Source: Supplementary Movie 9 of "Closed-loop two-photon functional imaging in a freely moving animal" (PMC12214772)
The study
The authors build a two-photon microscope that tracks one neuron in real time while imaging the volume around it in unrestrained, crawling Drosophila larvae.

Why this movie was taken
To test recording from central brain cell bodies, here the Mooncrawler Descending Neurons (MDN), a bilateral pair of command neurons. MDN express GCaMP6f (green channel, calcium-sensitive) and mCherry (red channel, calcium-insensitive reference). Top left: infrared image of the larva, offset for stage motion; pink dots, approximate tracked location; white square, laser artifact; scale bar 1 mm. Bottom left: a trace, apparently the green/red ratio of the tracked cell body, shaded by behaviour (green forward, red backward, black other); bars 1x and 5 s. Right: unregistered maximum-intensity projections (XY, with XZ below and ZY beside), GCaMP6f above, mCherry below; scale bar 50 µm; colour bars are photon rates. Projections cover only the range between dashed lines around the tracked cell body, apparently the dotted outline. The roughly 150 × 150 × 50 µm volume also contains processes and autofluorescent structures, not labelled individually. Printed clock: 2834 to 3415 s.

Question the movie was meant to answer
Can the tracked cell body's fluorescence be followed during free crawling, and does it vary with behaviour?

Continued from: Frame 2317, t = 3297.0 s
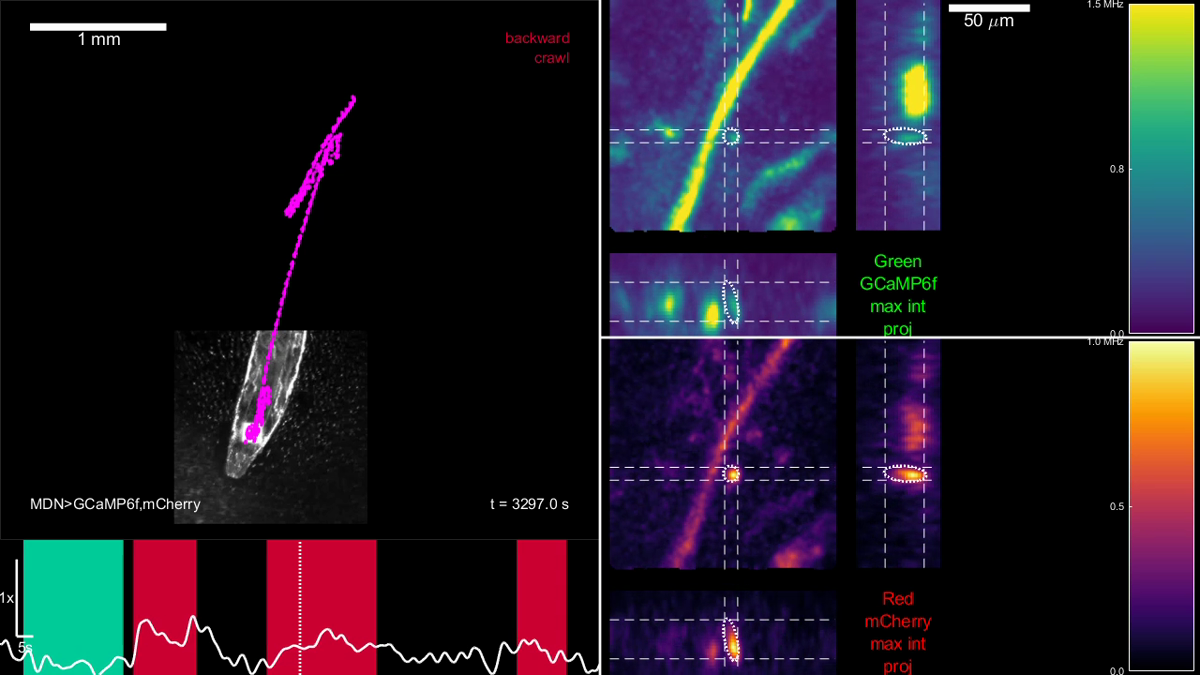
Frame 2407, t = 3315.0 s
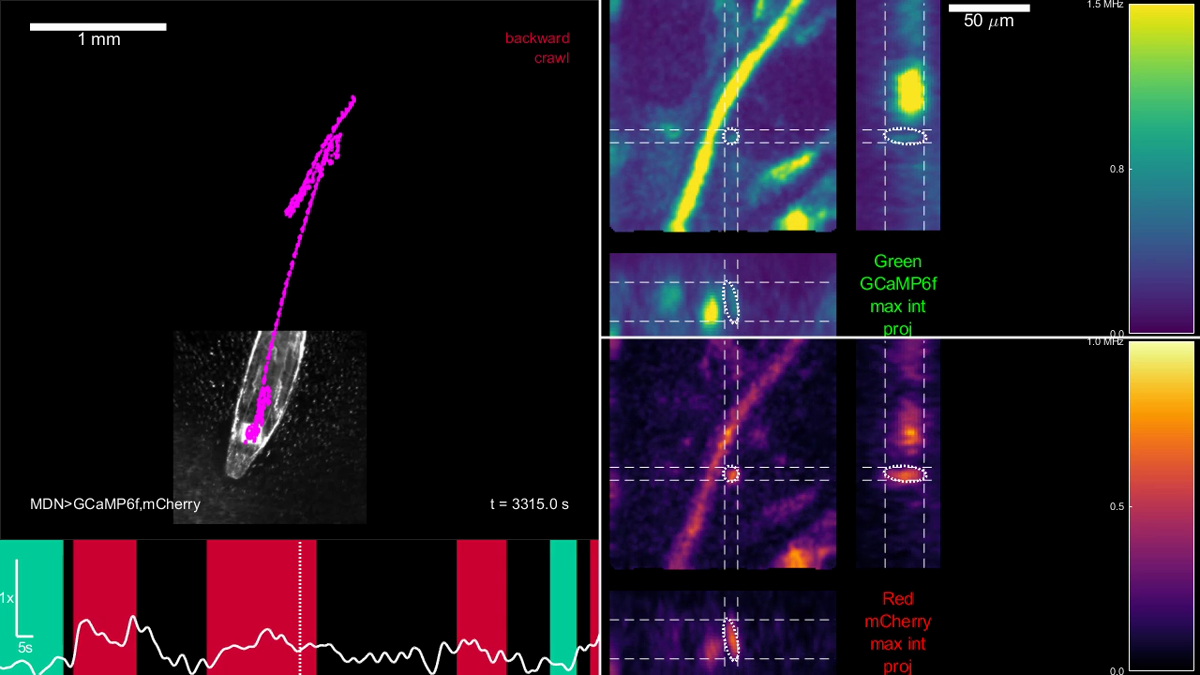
The MDN stays recruited through most of this fourth retreat, but its drive is modest and already ebbing. Its ratio climbs from the early shoulder to a low peak near 3305 s, then slips back to about the shoulder level while backward crawling is still scored. As in the first retreat, calcium declines before the behaviour ends, so the backward program probably doesn't need peak MDN drive to persist.

The larva makes essentially no net progress over these 18 s. The brain is about 50 µm farther back near 3303 s but has returned by 3305 s, suggesting a contraction that pulls the head backward without the body keeping the ground gained, probably through weak waves or slippage. The ratio's peak follows this pull by 2 to 3 s, the same order as the stride-linked ripples of the first retreat, so a pulse of calcium with the wave and a residual motion error are both possible.

In the soma, GCaMP6f brightens clearly around the peak and has settled back by 3315 s, while mCherry averages about the same at the start and end of the interval. The eased ratio therefore reflects lower calcium. The spot beyond the strand fades, probably with a change of posture or depth.

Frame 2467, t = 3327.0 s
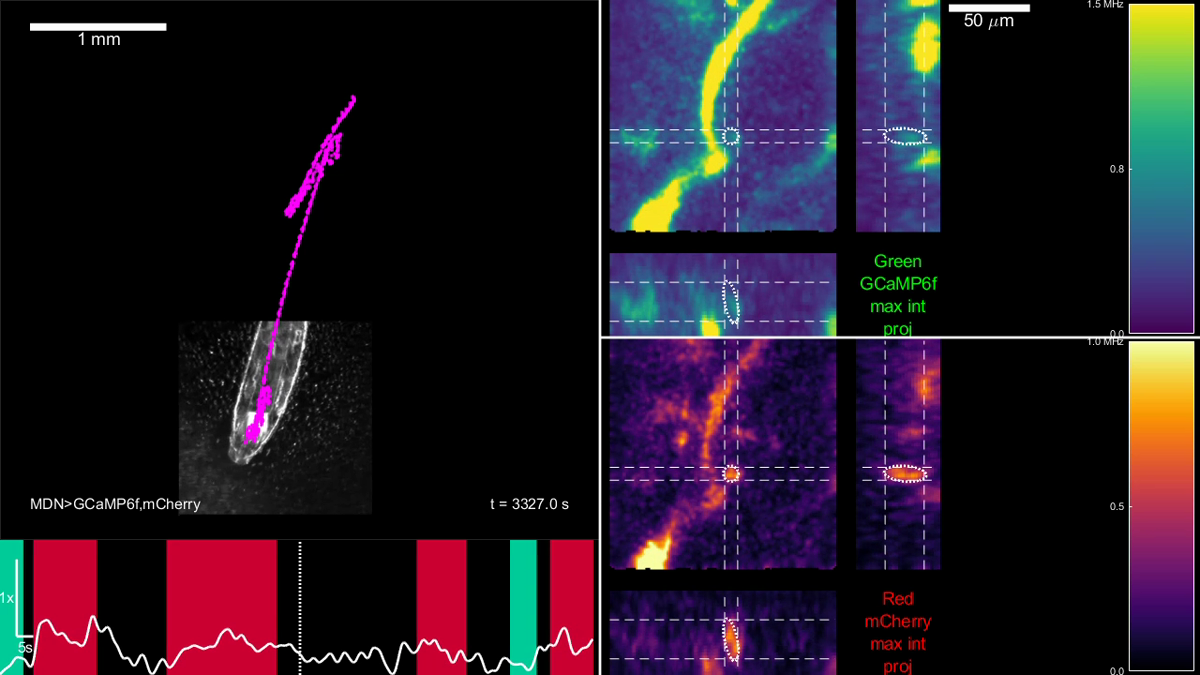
The MDN returns toward rest as the fourth retreat ends near 3320 s, with no forward run following. Its ratio does not drop with the behaviour: it holds a low shoulder from about 3317 to 3325 s, a few seconds past the scored end, and only then falls. In the soma, mCherry stays clear while GCaMP6f has sunk close to its quiet level, so the tracker still holds a cell with low calcium.

The body keeps working without travelling. The head shortens and the brain is drawn back about 95 µm by 3319 s, the head re-extends between 3321 and 3325 s, and it shortens again from 3327 s with a second pull of about 70 µm. The first pull falls at the end of the backward bout and the second in the pause, so anterior contractions outlast the scored retreat as MDN calcium declines.

The strand kinks sharply with each pull and straightens between them, as a flexible structure such as trachea might when tissue is compressed. At the first pull GCaMP6f and mCherry in the soma brighten together, and the ratio rises only slightly. The mCherry correction therefore cancels most of the motion, although the shoulder may still be partly motion.

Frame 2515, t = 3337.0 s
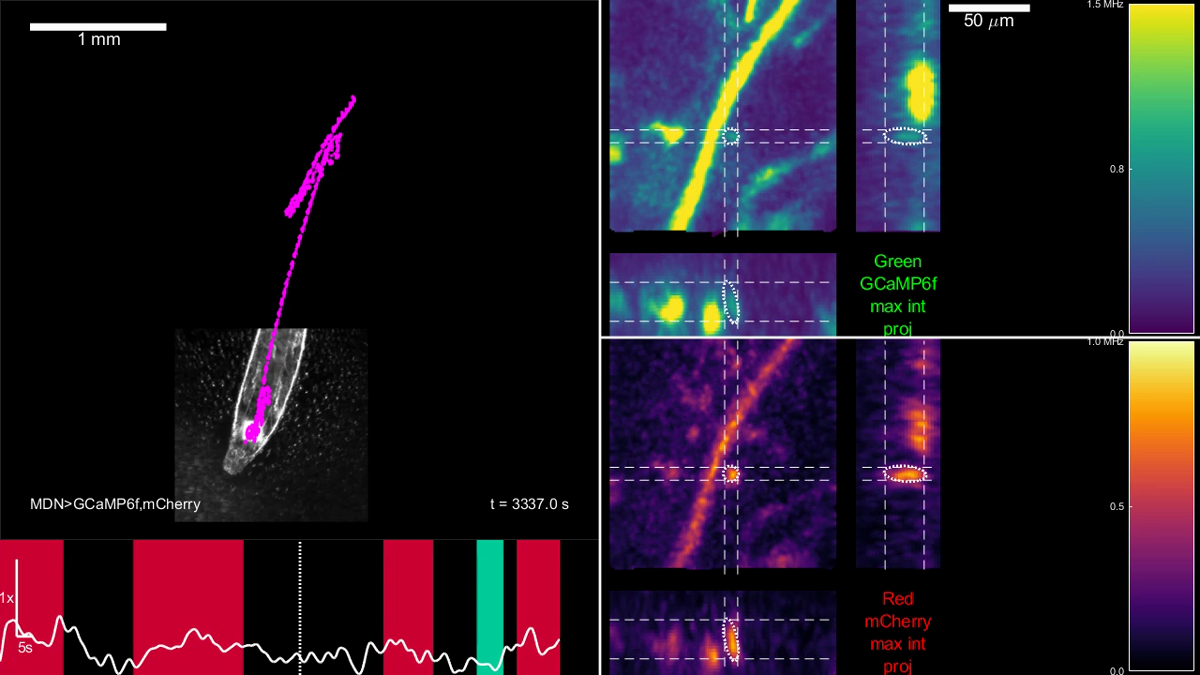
The MDN stays near rest while the larva remains paused between retreats. Its ratio only ripples near the floor, and the soma keeps its clear mCherry but faint GCaMP6f, so low calcium lasts beyond the pause's first few seconds with no forward run needed to suppress it.

The front of the body relaxes from its last contraction. The head re-extends over about 3 to 5 s, the kinked strand straightens by 3332 s, and both then hold steady with almost no travel. The ratio stays low throughout, further support for the mCherry correction. Its small ripples continue after the large deformation stops, so they are not simply body waves; residual motion or measurement noise is probable.

The spot beyond the strand becomes bright with GCaMP6f as the tissue straightens and stays bright. Its link to posture favours a change of position or depth over neural activity.

The pre-drawn trace stays low for about 20 s more, then rises before the next retreat near 3362 s, so a calcium lead may reappear.

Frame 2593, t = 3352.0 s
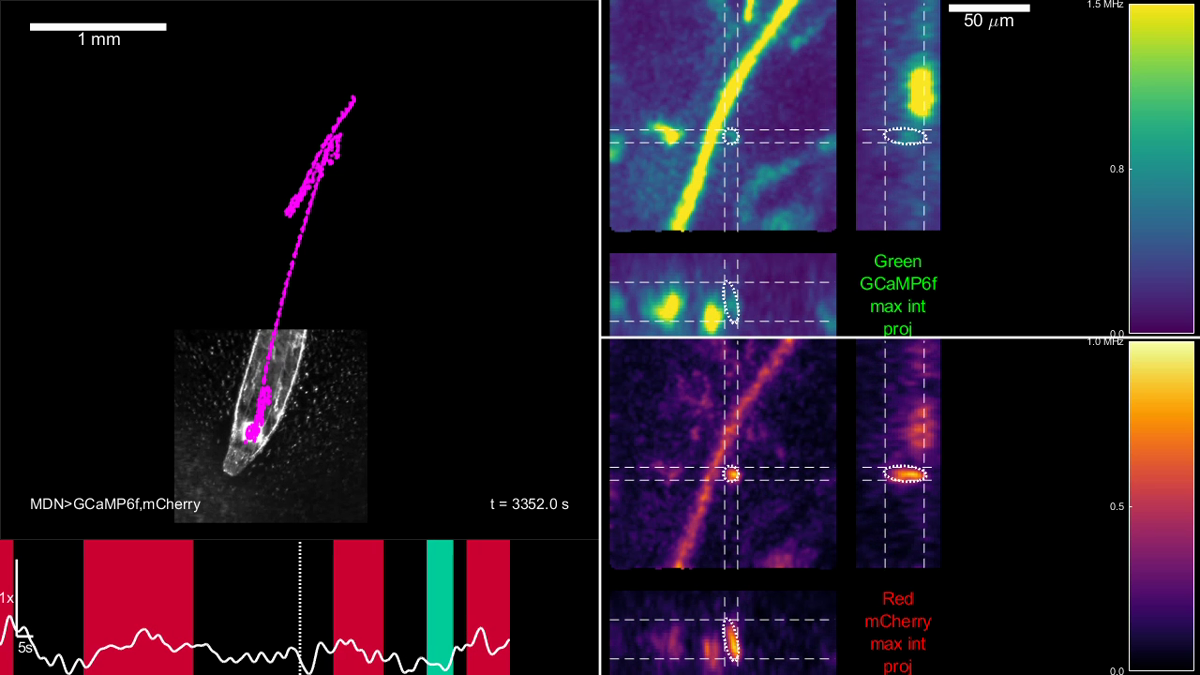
The MDN remains near rest while the larva stays paused, even though its front end is not fully still. Two brief pulls draw the brain back about 45 µm near 3340 s and a similar distance near 3347 s, each reversing within about 3 s with almost no net travel. These are probably local anterior contractions rather than completed crawling waves, and they occur without strong MDN calcium.

The strand bends with the pulls while the ratio only ripples near its floor. The spot beyond the strand shrinks and dims during the second pull and returns afterward, again favouring posture over activity.

The ratio is entering a dip at 3352 s. GCaMP6f in the soma is falling slightly as mCherry brightens, so the dip is probably a small drop in calcium exaggerated by the larger denominator. Fluctuations of this size also occur in a companion larva expressing GFP instead of GCaMP6f, so neither the dip nor the ripples need mean a change in MDN firing.

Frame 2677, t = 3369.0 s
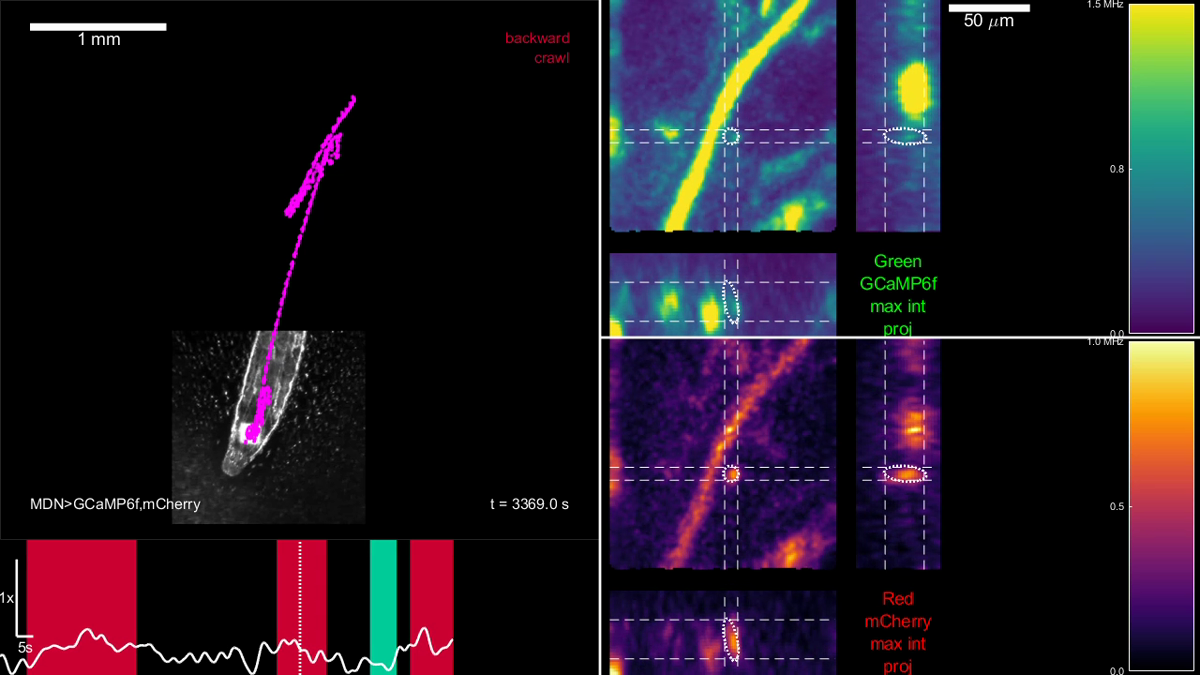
The MDN is recruited only weakly, if at all, as the larva enters its fifth retreat. Its ratio recovers from a trough near 3354 s, crosses the start of backward crawling near 3362 s, and reaches a low, broad peak near 3364 to 3367 s, below the fourth retreat's. By onset it has only just risen above the ripples seen during the pause, so much of the apparent lead is recovery from a dip.

The soma's GCaMP6f is slightly above its level in the pause while its mCherry is about the same, so the denominator does not explain the rise. The rise is small, however. In a companion larva expressing GFP instead of GCaMP6f, the ratio fluctuates this much without any calcium signal, so this is among the weakest examples of calcium accompanying retreat.

The brain makes almost no net progress. Tissue around the soma is nearly steady through 3366 s; by 3369 s the strand has bent a little and the spot beyond it has dimmed. A contraction is probably starting to deform the anterior body without producing effective travel, so scored retreat here reflects weak motor output and perhaps correspondingly weak MDN drive.

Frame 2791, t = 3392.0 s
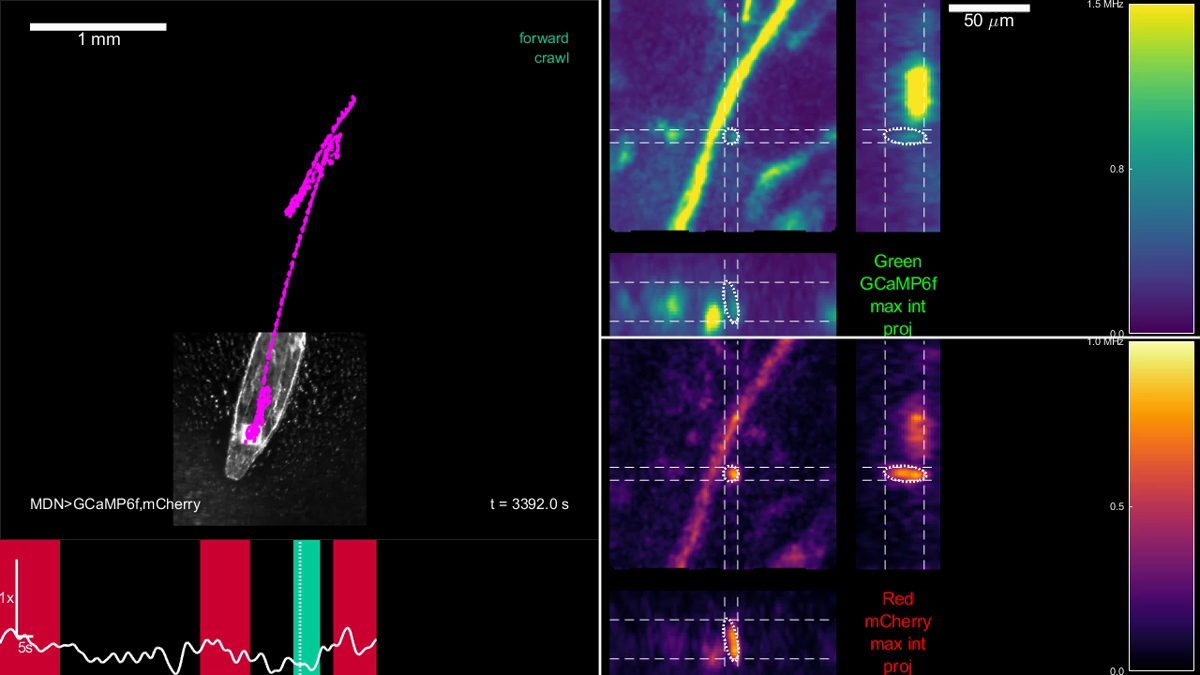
The MDN returns to near rest as the weak fifth retreat gives way to a pause and then a brief forward attempt. Its low ratio declines unevenly, rippling past the end of the retreat near 3377 s, and is near the floor by about 3384 s, before forward crawling is scored near 3390 s. Silencing therefore precedes this forward bout, unlike the run after the first retreat, which began with calcium still elevated.

From about 3375 to 3378 s a strong anterior contraction pulls the brain back about 90 µm and kinks the strand sharply; both recover by 3381 s, so no backward ground is kept. The retreat thus consists mainly of this one pull near its end. The ratio shows no comparable jump, again supporting the mCherry correction. Forward travel is so far only about 20 µm.

In the soma, GCaMP6f has dropped back to its quiet level while mCherry stays about the same, so the trough mainly reflects low calcium.

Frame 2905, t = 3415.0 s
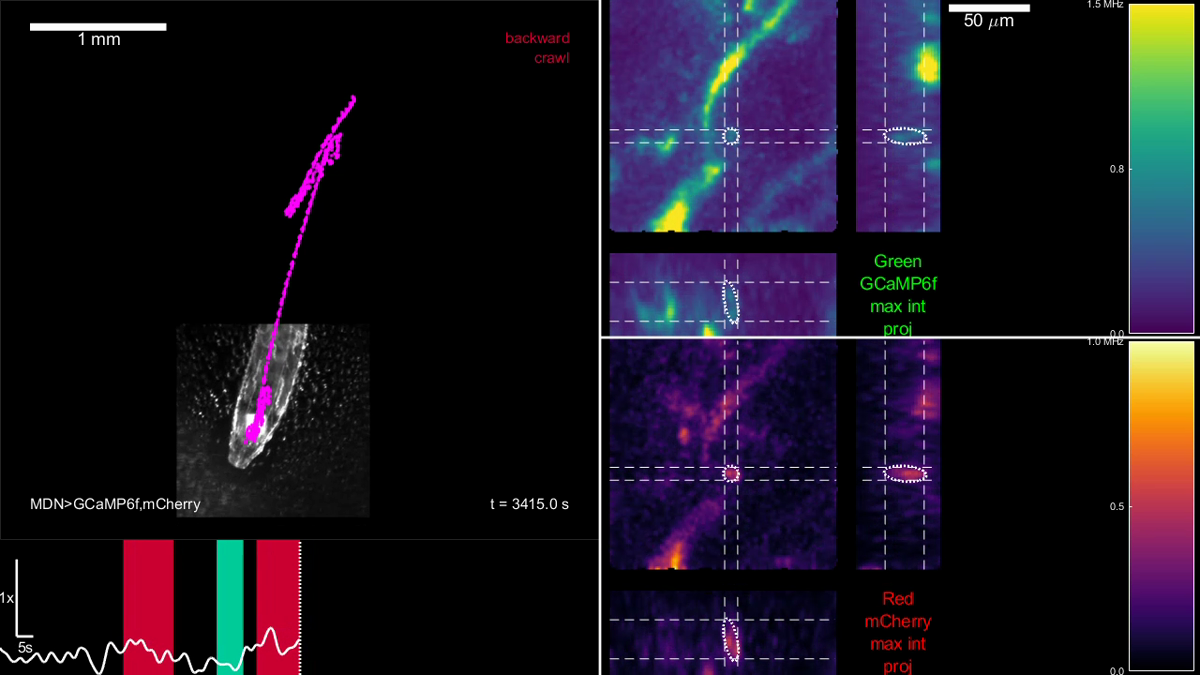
The MDN is recruited modestly as a sixth retreat begins near 3402 s, so all six scored reversals come with some rise in the soma's GCaMP6f, varying widely in size and timing. The ratio starts up from its trough near 3396 s, late in the forward attempt, but by onset has only regained roughly the pause's ripple level, so this apparent lead is mostly recovery from a dip. The clear peak comes near 3406 s, after onset and taller than the fifth retreat's. GCaMP6f brightens then with little change in mCherry, which favours calcium entry, though a GFP control larva shows excursions this large.

Two anterior contractions bracket this peak. The first shortens the head and draws the brain back 60 to 80 µm near 3401 s, just as the retreat begins, and has relaxed by 3403 s. The second starts only after 3413 s, pulls the brain back about 60 µm and kinks the strand, part of which leaves the imaged depth. The peak lies about 5 s after the first pull, in still tissue, so it is not an immediate motion error, but it could follow that contraction rather than drive it.

The ratio falls by 3410 s and partly rebounds. The soma's mCherry dims at the very end, so the late rebound may partly reflect the denominator. The cell stays tracked, and no backward ground has been kept before the final pull.

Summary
Drosophila larvae crawl forward with tail-to-head waves of contraction and back up by reversing them. Other work shows that MDNs trigger the reversal by exciting backward circuits and suppressing forward ones (PMC6097840). Here the tracked MDN soma was quiet through the long forward bout from 2834 s. Its calcium began rising before the first retreat near 2928 s, climbed for about 30 s to a high, fluctuating plateau, weakened before that retreat ended near 3009 s, then fell steeply in the pause and decayed into forward crawling by about 3043 s. During this retreat the ratio also rippled once per backward stride, about every 7 s. It stayed low as the larva sped up through 3116 s and during a sharp head bend at 3133 s. Five more retreats began near 3140, 3247, 3287, 3362 and 3402 s. Each came with a smaller rise than the first. The second carried the brain back about 0.3 mm; the last four consisted of brief pulls with almost no travel. Calcium also fell to the floor in pauses, as at 3282 s, so a forward run was not needed to silence the cell. Sustained MDN drive probably supports retreat but does not set its speed.

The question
Tracking is answered clearly: the soma stays in the outline with visible mCherry from 2834 to 3415 s, through more than 4 mm of forward and backward crawling and sharp tissue deformation, without comparable jumps in the ratio.

Variation with behaviour is answered well for the first three retreats. In the first, the soma's GCaMP6f doubles with mCherry no brighter, and it sinks again by 3043 s while mCherry holds. In the second and third, GCaMP6f rises by a third to a half. Average mCherry is nearly the same in and out of every retreat, so the denominator does not create these rises. In the companion larva expressing GFP instead of GCaMP6f (Supplementary Movie 10), the ratio averages the same forward and backward but ripples, with isolated peaks up to about 0.7x. The first retreat (peak 1.7x) is far beyond that; the sustained levels of the second and third also exceed it; the fourth is modest; the fifth and sixth lie within it. This is one GCaMP6f cell in one larva, and correlation cannot show that MDN caused the retreats.

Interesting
First, the peak ratio is largest in the first retreat, about half that in the next two, and smaller in the last three. MDN recruitment may adapt, or its inputs may weaken. Quiet GCaMP6f and mCherry levels do not decline over the recording, so bleaching is an unlikely cause. I am confident of the trend, not its cause. Repeated, identical reversal-evoking stimuli would test it.

Second, onset timing varies: the first rise leads reversal by about 9 s, the third is abrupt, and the fourth follows reversal. Other inputs or untracked MDN cells may start some retreats, with this cell maintaining them. In other work a 0.3 s MDN pulse sufficed to start a wave, backward waves also occurred without MDN activation, and silencing the MDN lines stopped ongoing backward runs (PMC6097840), so both roles are plausible. I am moderately sure timing varies, since ripples blur small leads. Recording both sides' MDNs through spontaneous reversals would show which cell leads.

Third, one question is whether MDN calcium follows individual contractions. In the first retreat nearly every backward step is followed within a few seconds by a ripple crest, yet similar-looking anterior pulls in pauses (3271, 3327, 3340 and 3347 s) bring no comparable crest. The ripples may be stride-linked calcium or residual motion, and the pulls may be local head movements or aborted waves using other circuits. I am sure of the pulls and the stride timing, unsure of their origin. Imaging segmental muscles or motor neurons alongside MDN, with a GFP control analysed stride by stride, would separate these.

